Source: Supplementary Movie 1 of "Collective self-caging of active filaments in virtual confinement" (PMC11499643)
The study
The authors put the gliding freshwater cyanobacterium Oscillatoria lutea (strain SAG 1459-3) in a Petri dish of liquid medium, project compact light patterns onto the dish bottom, film how single filaments and whole colonies behave, and compare this with simulations.

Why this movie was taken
It shows individual filaments at the border of a light pattern, before the colony experiments. Filaments are about 5 µm wide, flexible chains of cells that glide on the surface in either direction along their length, also in darkness. Transmitted brightfield on an inverted microscope, no stain or fluorescent marker, single panel. The bright area is illuminated. The grey area is shaded by a green filter in the light path; the species absorbs little green light, so this area is effectively dark to it. The mask is focused onto the dish bottom; there is no physical wall in the dish. Scale bar 50 µm. Playback is 120 times real speed; the frame interval is not stated and no clock is printed.

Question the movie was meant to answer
How do the position, gliding direction and body orientation of single filaments behave at the border between light and dark?

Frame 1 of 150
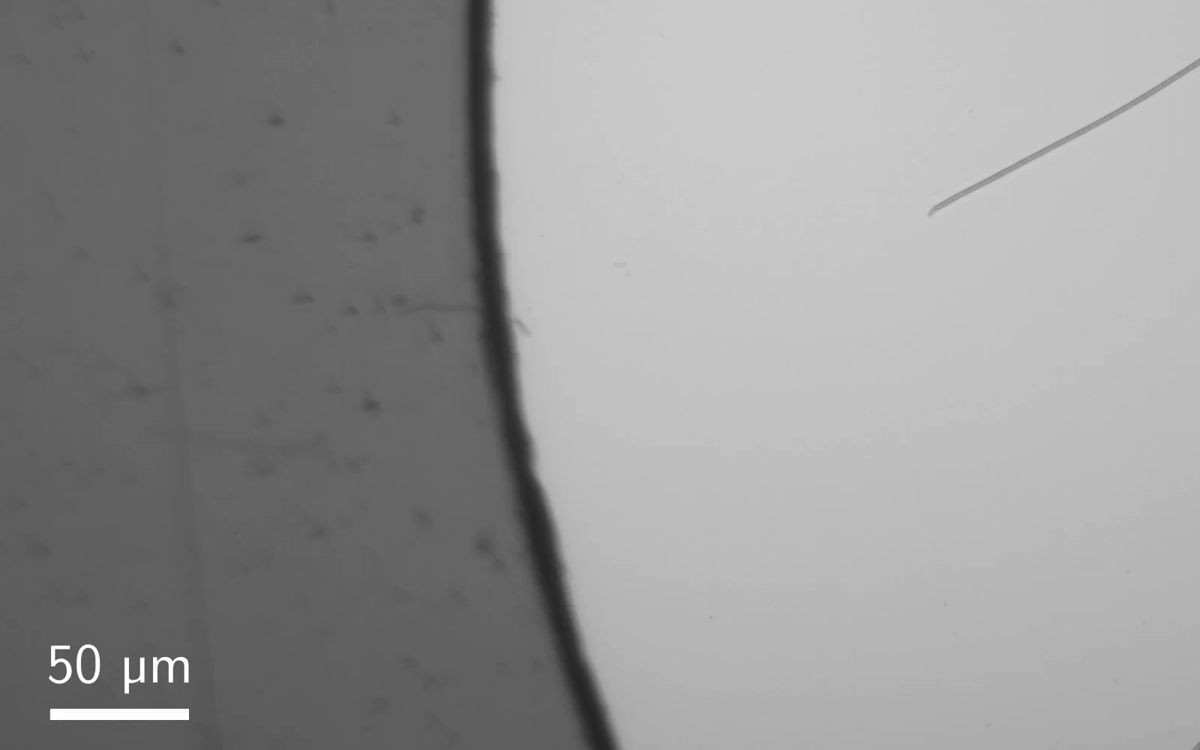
The system is a single Oscillatoria lutea filament: a flexible chain of photosynthetic cells, joined end to end, that moves as one body. Filaments of this kind glide along their long axis while touching a surface and can reverse without turning around, because either end can lead. The motor is still debated. Force measurements on O. lutea itself argue against slime extrusion as the driving force and favour adhesive contacts, such as focal adhesions or modified type IV pili, with slime acting as lubricant (PMC11178357). The cells must also coordinate their propulsion direction along the chain, by a signal that is not well understood.

Light powers photosynthesis, so staying lit matters. Many gliding cyanobacteria reverse when light drops, a scotophobic response. The experiment tests whether these filaments do so at a purely optical border, and whether they also steer or turn their bodies there. With no wall, a repeatable response at the border would have to come from sensing, although a single reversal there could still be spontaneous.

At this moment the filament lies wholly in light as far as we can see, with one end about 150 µm from the border and at least 110 µm of body extending out of view. Its body is nearly straight, with a slightly hooked tip, and points obliquely toward the dark. One frame cannot show whether it is gliding, or which end leads.

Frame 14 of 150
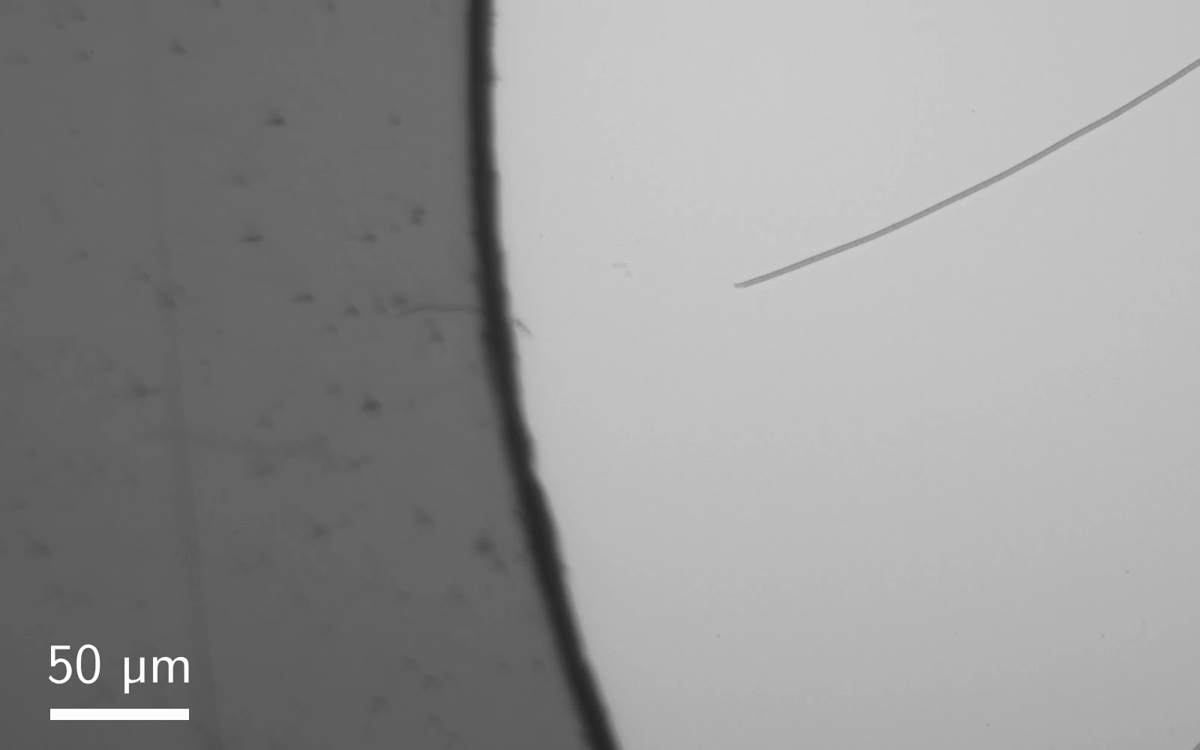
The filament is gliding toward the dark with the end we can see leading, which settles the question left open in frame 1. The tip has advanced about 75 µm at a nearly constant rate, without pause or reversal, and is now roughly 85 µm from the border. The body feeds along the track the tip laid down rather than sweeping sideways, so its cells are probably all pushing the same way along the chain. More of the body has come into view, and the filament is at least 185 µm long.

The tip's path curves gently, turning the leading part by about 10° so that it now faces the border more squarely. The visible body is still fully lit, so a response to darkness is unlikely. Slight bending inherent in the flexible chain, or uneven propulsion, is a likelier cause. So far nothing suggests that the filament senses the border from a distance.

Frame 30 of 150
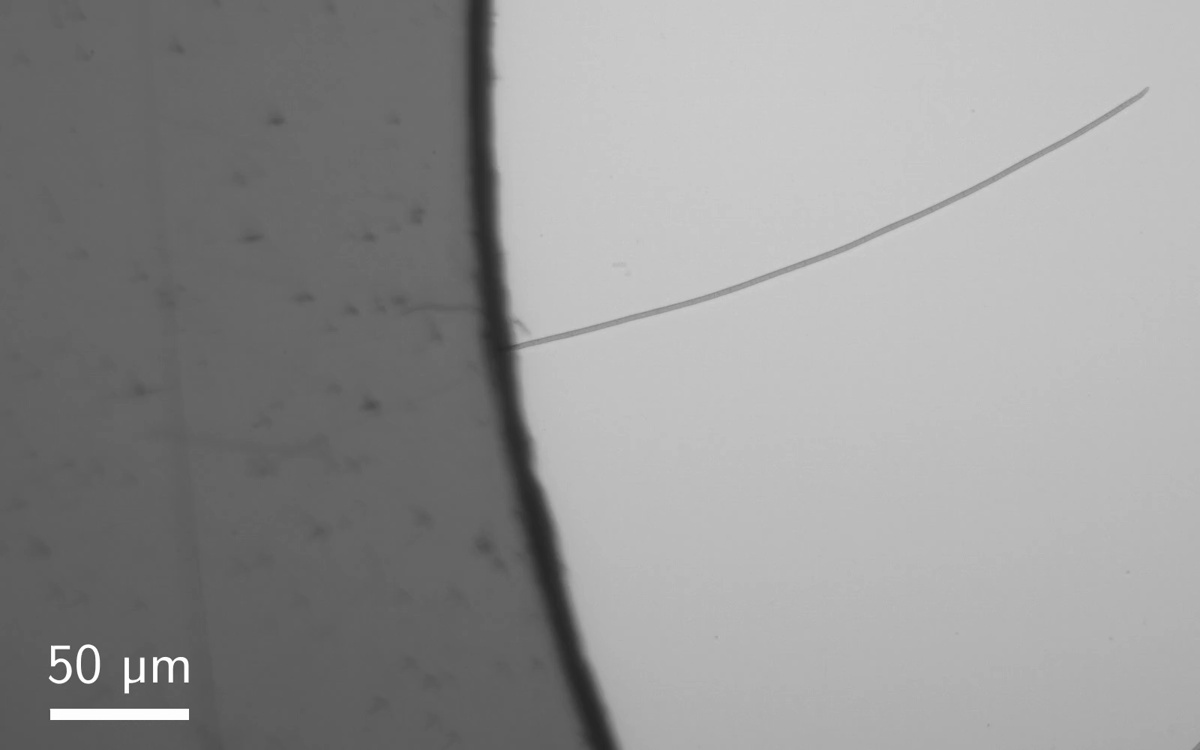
The filament has kept gliding until its leading tip reaches the edge of the dark, showing no visible avoidance on the way. The tip covers about 90 µm at a nearly constant rate, and over the last few frames the trailing end, now in view, advances as fast as before. The chain is therefore still driving forward as a unit, and sensing at a distance looks even less likely.

Both ends are now visible, giving a length of about 260 µm, so only the first few cells are entering the light-dark transition while nearly all the others remain lit. If these cells detect the drop in light, they have not yet changed the motion of the chain.

The front has turned about 5° more and meets the border almost squarely. The body still follows the same gentle curve, so this probably continues the earlier bend rather than steering by light.

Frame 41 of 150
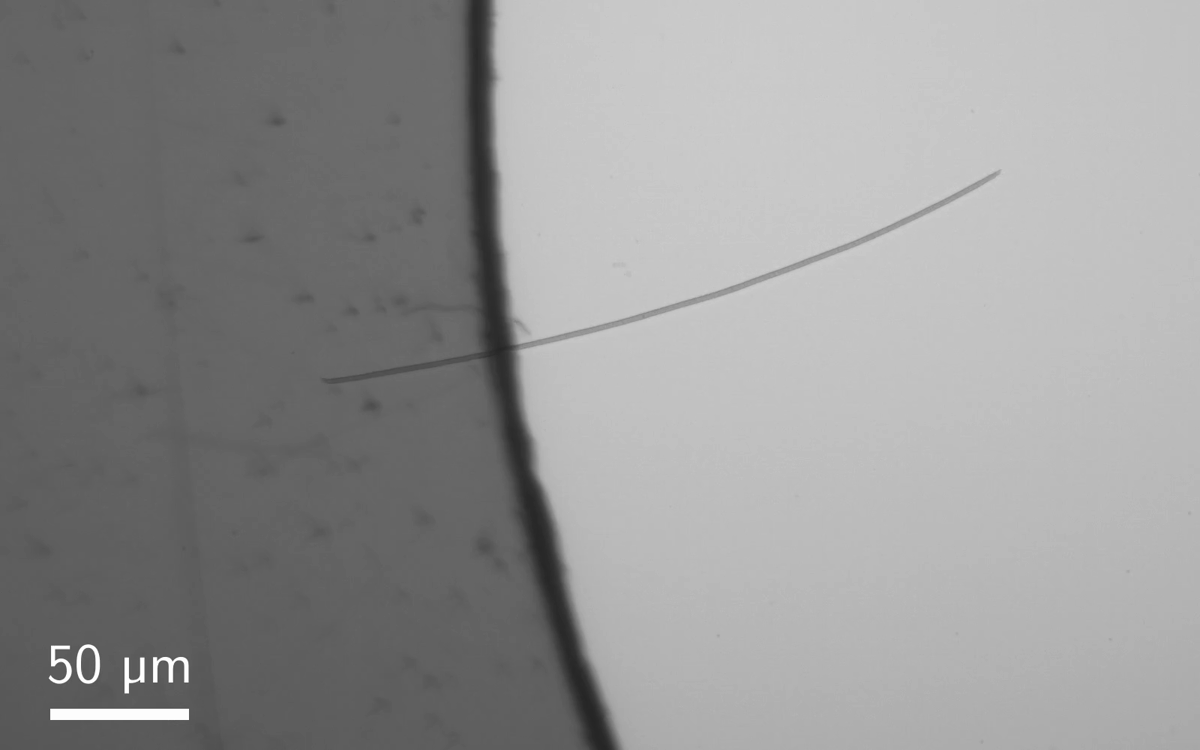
The filament carries its leading cells across the border and keeps gliding, so the first loss of light does not trigger an immediate reversal. About 60 µm of the body, roughly a quarter of the chain, is now in the dark. The lit trailing end has advanced about 60 µm without pause, although from about frame 38 both ends ease by some 6%, from 5.7 to 5.4 µm per frame.

The shaded cells are evidently not opposing the rest strongly: the loss of speed is slight and the chain does not buckle. They may still be propelling themselves, since this species also glides in darkness, or the lit majority may be driving them along. The easing may be a first, weak effect of shading or ordinary speed variation. If the cells have sensed the drop, their signal has not yet switched the chain's direction. A delay or a need for more shaded cells could explain this, and the frames cannot separate the two.

The body follows its tip through the same crossing point, almost perpendicular to the border. The front bends only slightly further, continuing its earlier curve, so there is still no sign of steering back toward light.

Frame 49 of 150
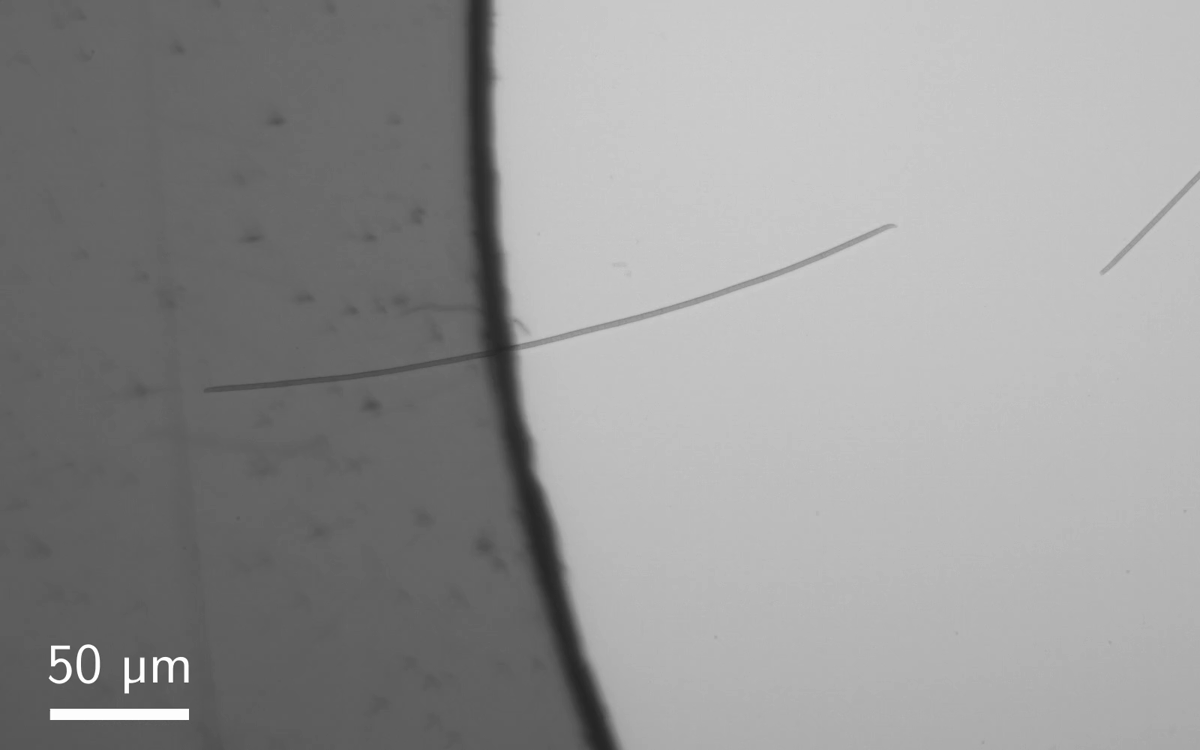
The filament still glides into the dark without reversing, although about 105 µm of its body, roughly 40% of the chain, is now shaded. Both ends advance about 43 µm, only some 6% slower than in full light, so no part of the chain visibly brakes. This weakens the idea that shading about a quarter of the cells is enough to trigger reversal at once. A slower signal or a higher shaded fraction both remain possible. The front turns only about another 5°, again continuing its old curve.

The bent trailing tip switches sides almost every frame in a regular rhythm, and the leading tip does so too. That fits rotation of the chain about its long axis, as known in other filamentous cyanobacteria (PMC12956854), although at this sampling the true rate is ambiguous.

A second filament glides into view through the light, heading obliquely toward the border on its own track at a slightly higher speed. Its leading end is still about 220 µm from the border, so its heading is unlikely to be a border response.

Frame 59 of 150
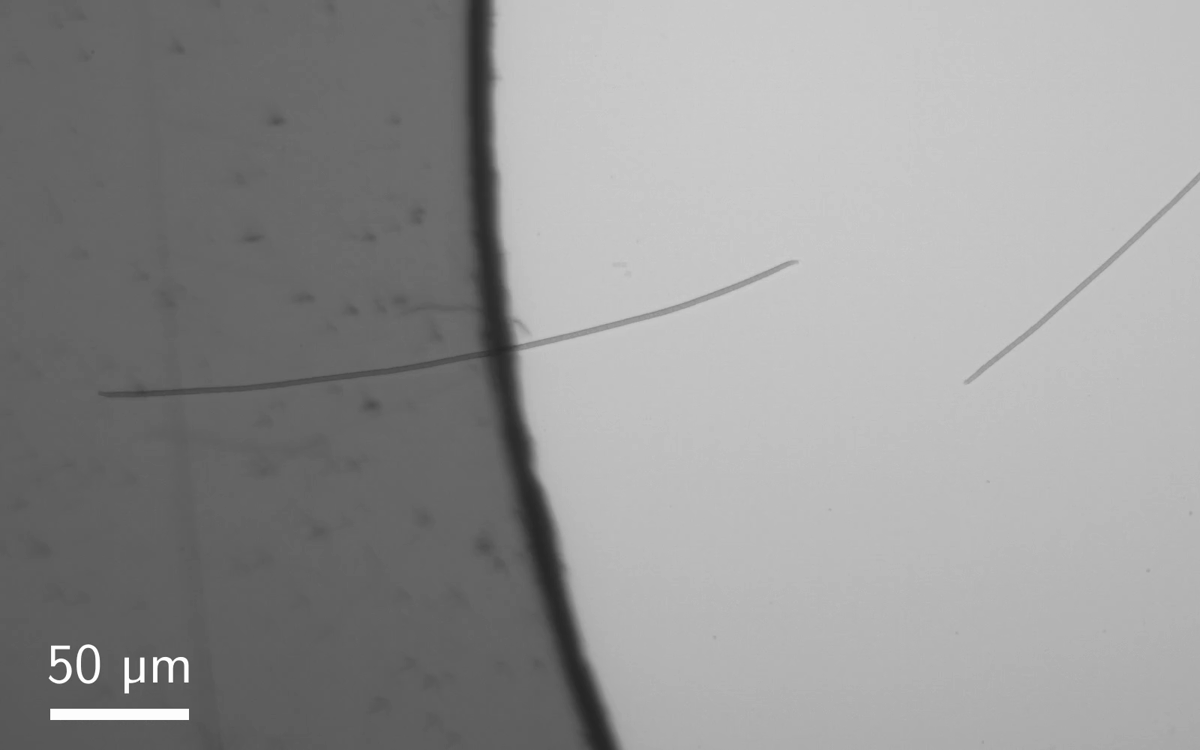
The filament is still gliding into the dark without reversing, but its drive has faltered. Each end advances only about 38 µm over ten frames, roughly 30% below the earlier pace. The loss is uneven: speed falls from about 5 µm per frame at frames 49 to 50 to just under 3 at frames 54 to 55, then partly recovers to nearly 4 by frame 58. The second filament, wholly lit as far as we can see, gives a useful comparison: it advances about 62 µm without slowing, so the change belongs to the first chain rather than to the recording.

About 145 µm, or nearly 60% of the body, is now shaded. Some cells may already be switching direction and pulling against the rest, as in a tug-of-war whose balance shifts back briefly, or shaded cells may be propelling more weakly. The slowing could also be spontaneous. Both ends slow and recover together and the chain does not buckle, so any opposing force is still modest.

The shaded front continues its gentle curve without turning back. As the chain slows, its bent tips swing from side to side more slowly, at about one cycle per three frames. Rotation locked to gliding, at one turn per roughly 10 µm travelled, would explain this.

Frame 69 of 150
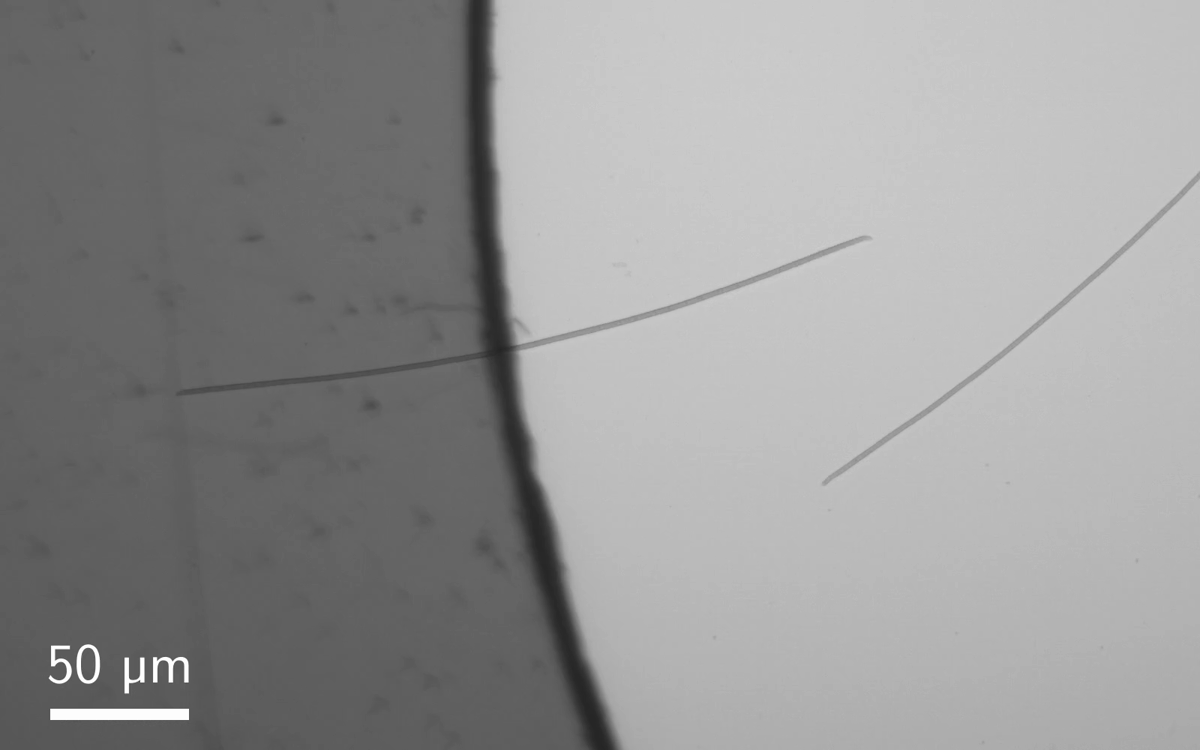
The filament reverses: its cells have switched propulsion, and the formerly trailing, lit end now leads the chain out of the dark. It crept only about 7 µm deeper until around frame 62, which makes the earlier slowing look like the run-up to reversal. It then turned back within a couple of frames and regained about its original speed, withdrawing roughly 35 µm.

At the turning point about 150 µm, or 60% of the body, was shaded; now it is nearer 45%. Both ends reverse together within the sampling, so the cells probably switched nearly in concert. The new leading portion flips between nearly straight and slightly bent from frame to frame, more like rotation of a slightly curved chain than buckling under compression. The body withdraws along its inbound track without turning around.

The second, still-lit filament keeps its course and speed, arguing against a dish-wide trigger. A scotophobic reversal is likely, but one event cannot exclude a spontaneous reversal or separate a signalling delay from a shaded-fraction threshold.

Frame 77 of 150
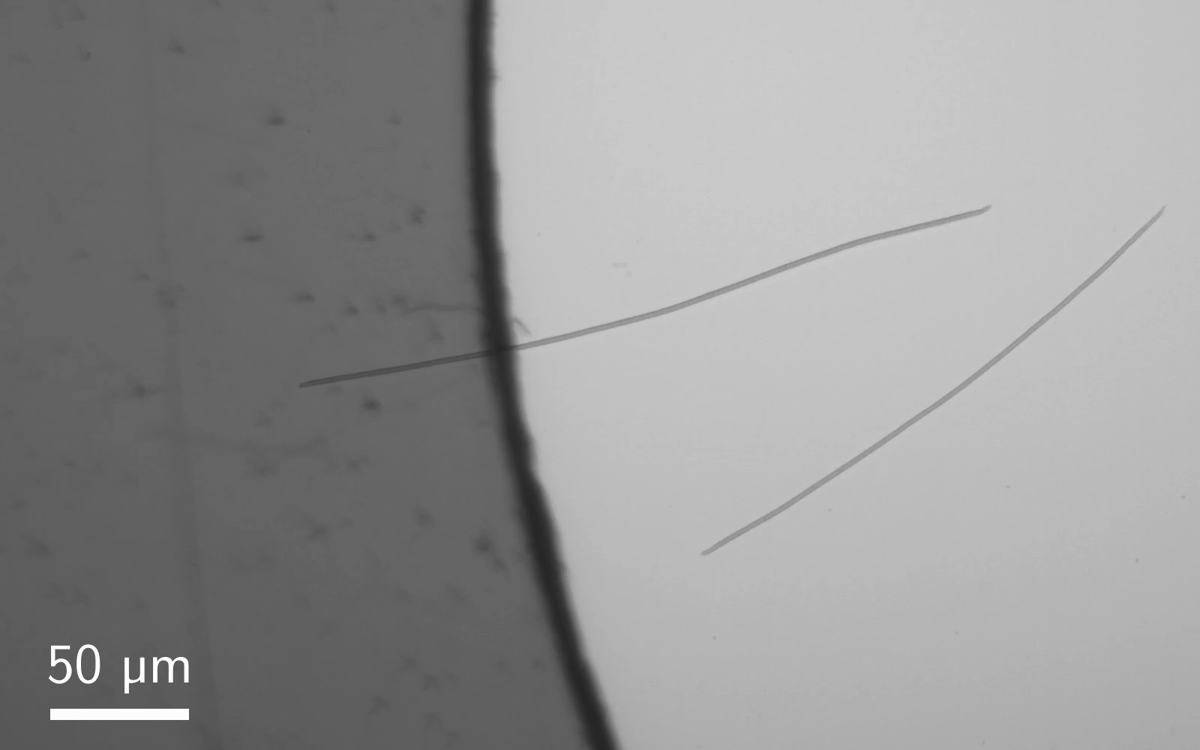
The reversal holds: the first filament keeps withdrawing into the light led by its newly adopted front, so its cells keep the switched polarity rather than briefly backing up. Both ends move about 44 µm, at roughly the speed of its inbound run. About 70 µm of the body, just over a quarter, remains shaded. On the way in, a similar shaded fraction accompanied motion the other way, so direction depends on the chain's history and is not set by the momentary share of dark cells. Re-illuminated cells trigger no second switch.

The body still passes through the same crossing point, but well inside the light the new front has begun a path of its own. It lies about 8 µm off the inbound track and is turned roughly 10° clockwise, the same sense in which the chain bent on its way in. This far from the border, a built-in bias is likelier than steering by light. The front also alternates between bent and nearly straight, supporting axial rotation in this direction too.

The second filament, now fully in view and about 210 µm long, approaches at steady speed, roughly 60 µm from the border. Its front turns about 5° to face the dark more squarely, so again nothing suggests avoidance before contact.

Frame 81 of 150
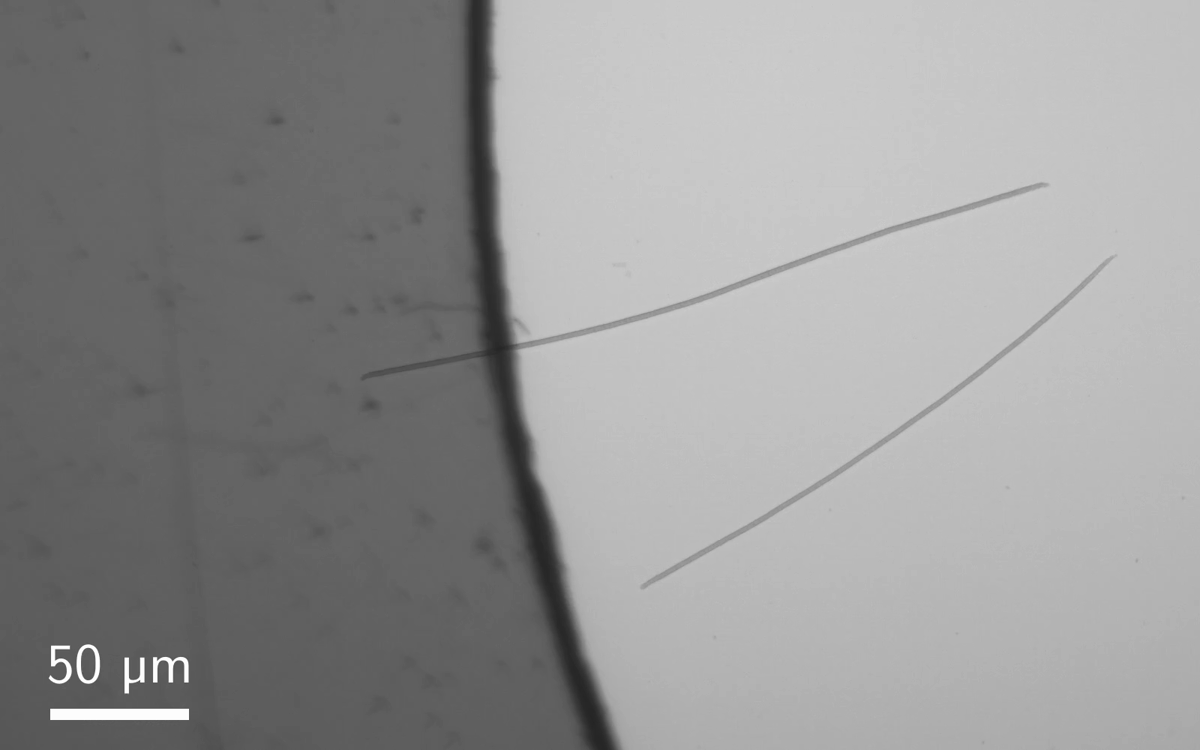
The two filaments now glide past each other in opposite directions, each holding its own polarity, so bulk flow in the medium cannot explain the first filament's return. It withdraws another 22 µm at an unchanged pace, with its front and its shaded rear advancing equally. About 50 µm, a fifth of the chain, is still dark. The switched propulsion therefore persists as the light stimulus fades, which suggests a stored direction that does not need continued shading.

Both of its ends alternate between bent and straighter shapes, as expected if a slightly curved chain rotates as a unit, although the sampling cannot give a rate.

The second filament advances about 25 µm, still fully lit and unslowed, and its tip is roughly 30 µm from the border. Its approach is only slightly off perpendicular, with no visible steering, so it is about to provide a second test of whether reversal follows entry into the dark.

